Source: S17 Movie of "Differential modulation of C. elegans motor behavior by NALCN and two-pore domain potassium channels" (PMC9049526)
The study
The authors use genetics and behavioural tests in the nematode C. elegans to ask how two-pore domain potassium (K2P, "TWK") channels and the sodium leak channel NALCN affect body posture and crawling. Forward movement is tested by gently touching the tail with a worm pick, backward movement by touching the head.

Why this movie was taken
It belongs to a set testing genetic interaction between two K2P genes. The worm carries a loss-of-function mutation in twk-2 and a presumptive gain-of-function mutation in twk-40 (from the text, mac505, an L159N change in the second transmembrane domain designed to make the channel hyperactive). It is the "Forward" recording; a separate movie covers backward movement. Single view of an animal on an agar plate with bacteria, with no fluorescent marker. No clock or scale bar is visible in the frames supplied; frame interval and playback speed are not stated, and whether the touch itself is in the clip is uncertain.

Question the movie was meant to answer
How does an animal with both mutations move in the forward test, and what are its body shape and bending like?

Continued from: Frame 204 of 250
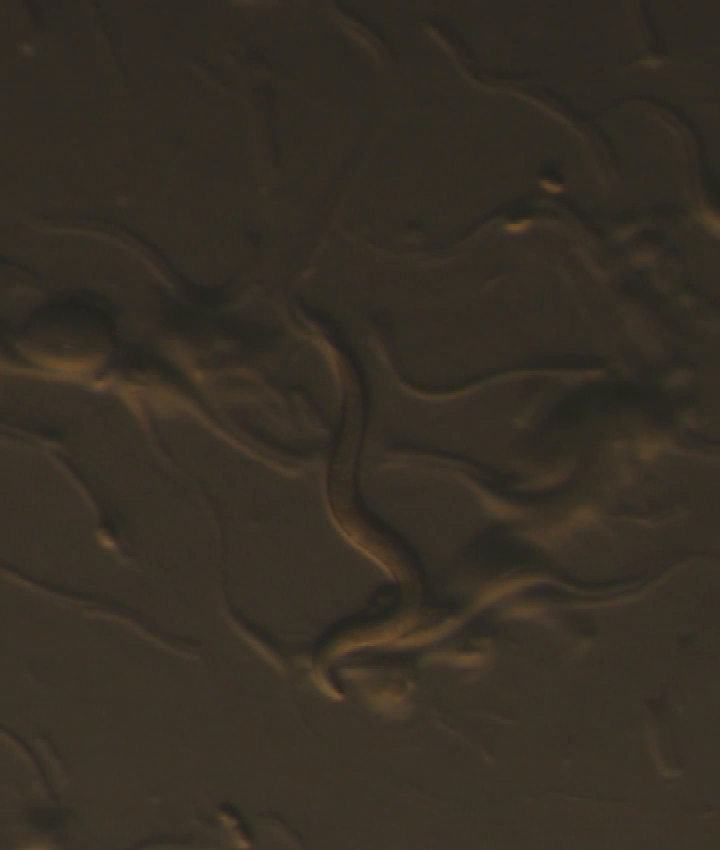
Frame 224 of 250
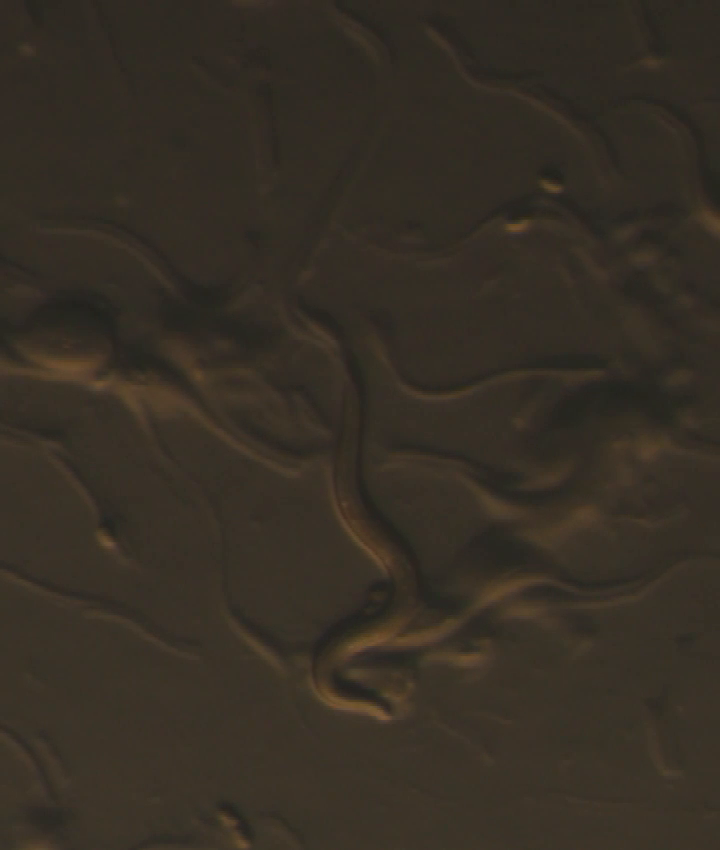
The worm's head motor system builds the fifth bend into a full U and, at the very end, begins to switch sides again. The tip first extends, then curls steadily inward while the bend lengthens to include the neck, so muscle on its inner side is probably shortening progressively from head to neck. In the last frames the tip stops curling and turns outward, giving a slight opposite flexure that could start a sixth bend, though as yet it is only tentative.

Behind the head, the fifth and fourth bends stay nearly fixed on the agar while a small midbody spot moves headward by roughly one-twelfth of a body length. The tail also thins out of its groove. This shows real whole-body travel, consistent with relay by B-type motor neurons. The rear bends become shallower, however, so the double mutant's deep bending is concentrated anteriorly; bend amplitude may fade as the wave reaches the tail, or the body may simply be following a straighter path.

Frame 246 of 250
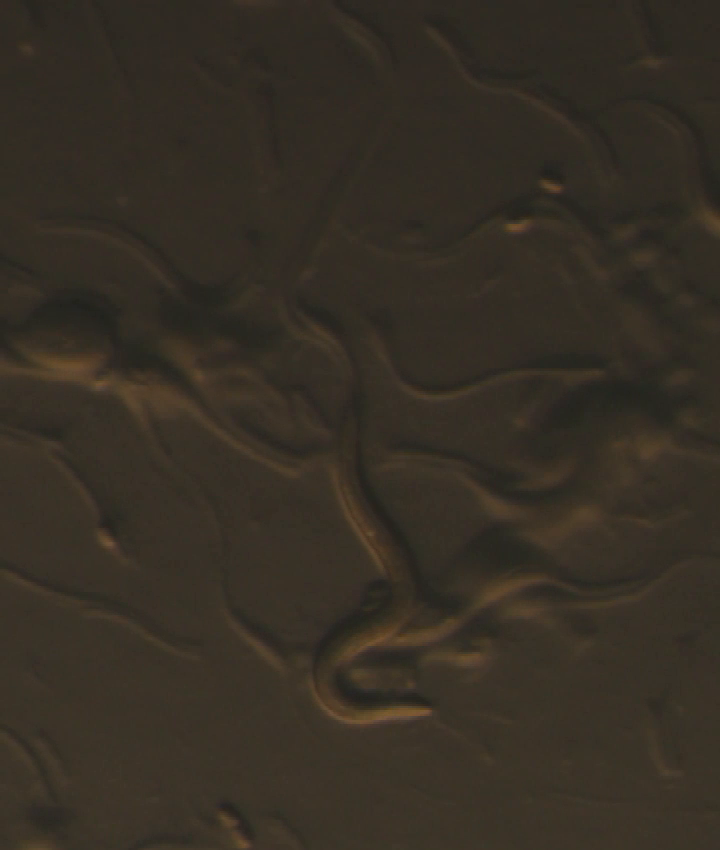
The worm keeps crawling forward as its fifth bend moves back through the neck, but its head has not switched sides after all. The slight outward flexure I tentatively read as a sixth bend was transient: the tip levels, turns slightly inward around mid-interval, then extends nearly straight. Head muscle inside the bend is probably relaxing while contraction persists farther back, consistent with relay by B-type motor neurons.

The U stays in nearly the same place on the agar as it widens and the body feeds through it. The midbody spot moves headward by roughly one-fourteenth of a body length, about as far as the tip advances, so this gain is mostly whole-body travel rather than unbending. The tail also thins farther out of its groove.

The double mutant therefore crawls with coordinated bends, deepest in front and shallow behind, despite hyperactive TWK-40. Without the single mutants, wild type and a timescale, neither rescue by twk-2 loss nor true speed can be judged here, and no touch is visible.

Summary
In this worm, head motor neurons start each bend, and B-type motor neurons probably relay it backward as body-wall muscle contracts on one side and relaxes on the other. K2P potassium leak should quiet this circuit, and NALCN sodium leak should excite it.

The worm began in a bent posture (frame 1) and crept forward. Its head switched sides at about frames 34, 93, 137 (after a false start at 125-132) and 198, making five successive bends of alternating sign. A sixth, suggested at frame 224, did not develop. The bends stayed almost fixed on the agar while body fed through them, so contraction passed to more posterior muscle. A rear-body spot slid headward by about one-seventh of a body length (frames 99-117, the fastest stretch) and the tail vacated its groove, confirming whole-body travel. Some head gain instead came from unbending, notably at frames 12-24 and 155-175. By frame 246 the trunk had advanced roughly nine-tenths of a body length without backing up. I found no visible touch in the frames examined.

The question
The movie answers this partly. This double mutant crawls forward with coordinated, alternating bends that are deep in the head and anterior body (frames 51, 99 and 246). It is neither paralysed nor limp, and I saw no uniform whole-body shortening. The rear body became straighter late on (frames 175-246), although at frame 1 the body was sharply bent about a third of its length behind the head. Presumptive TWK-40 hyperactivity therefore does not abolish forward movement or bending in this twk-2 mutant background.

In the study's wild-type and twk-2(lf) forward movies, the head switches sides roughly every 15-20 frames and the worm covers a body length in about 70 and 50 frames. Here switches come every 44-61 frames, and nine-tenths of a body length takes about 245. If the movies play at one rate, which is not stated, the double mutant is slow mainly because its rhythm is slow: each body length costs about four to five switches here, near the wild-type animal's four. One animal per genotype, and no movie of twk-40(gf) alone in the set, cannot show whether losing TWK-2 restored anything. Absolute speed and touch response remain unresolved, because there is no timescale and no visible stimulus.

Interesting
1. The head dwells on one side and then flips quickly, with switches 44-61 frames apart and false starts near frames 125-132 and 224. Wild-type worms also bend more slowly than they straighten, and a model in which proprioceptive thresholds switch the active muscle reproduces this (PMC8560089). The flip is therefore probably normal and the long dwell the unusual part; excess leak might delay reaching threshold. The pattern is fairly clear, but the mechanism is a guess. Timed tracking and head motor neuron calcium imaging in all genotypes could test it.

2. Late bends are deep in front and shallow behind (frames 175-246). Posterior relay or muscle drive may be weak, or the rear may simply follow a straighter path. Confidence is moderate for the pattern and low for the cause. Curvature maps from many animals, with B-type neuron and muscle calcium imaging, would help.

3. The head stayed nearly straight while advancing along a groove (frames 163-193), then flipped across it. The groove may guide the head mechanically, or touch input may delay switching. Confidence is low. Comparing smooth agar with moulded grooves, with and without touch-receptor mutations, would separate these.

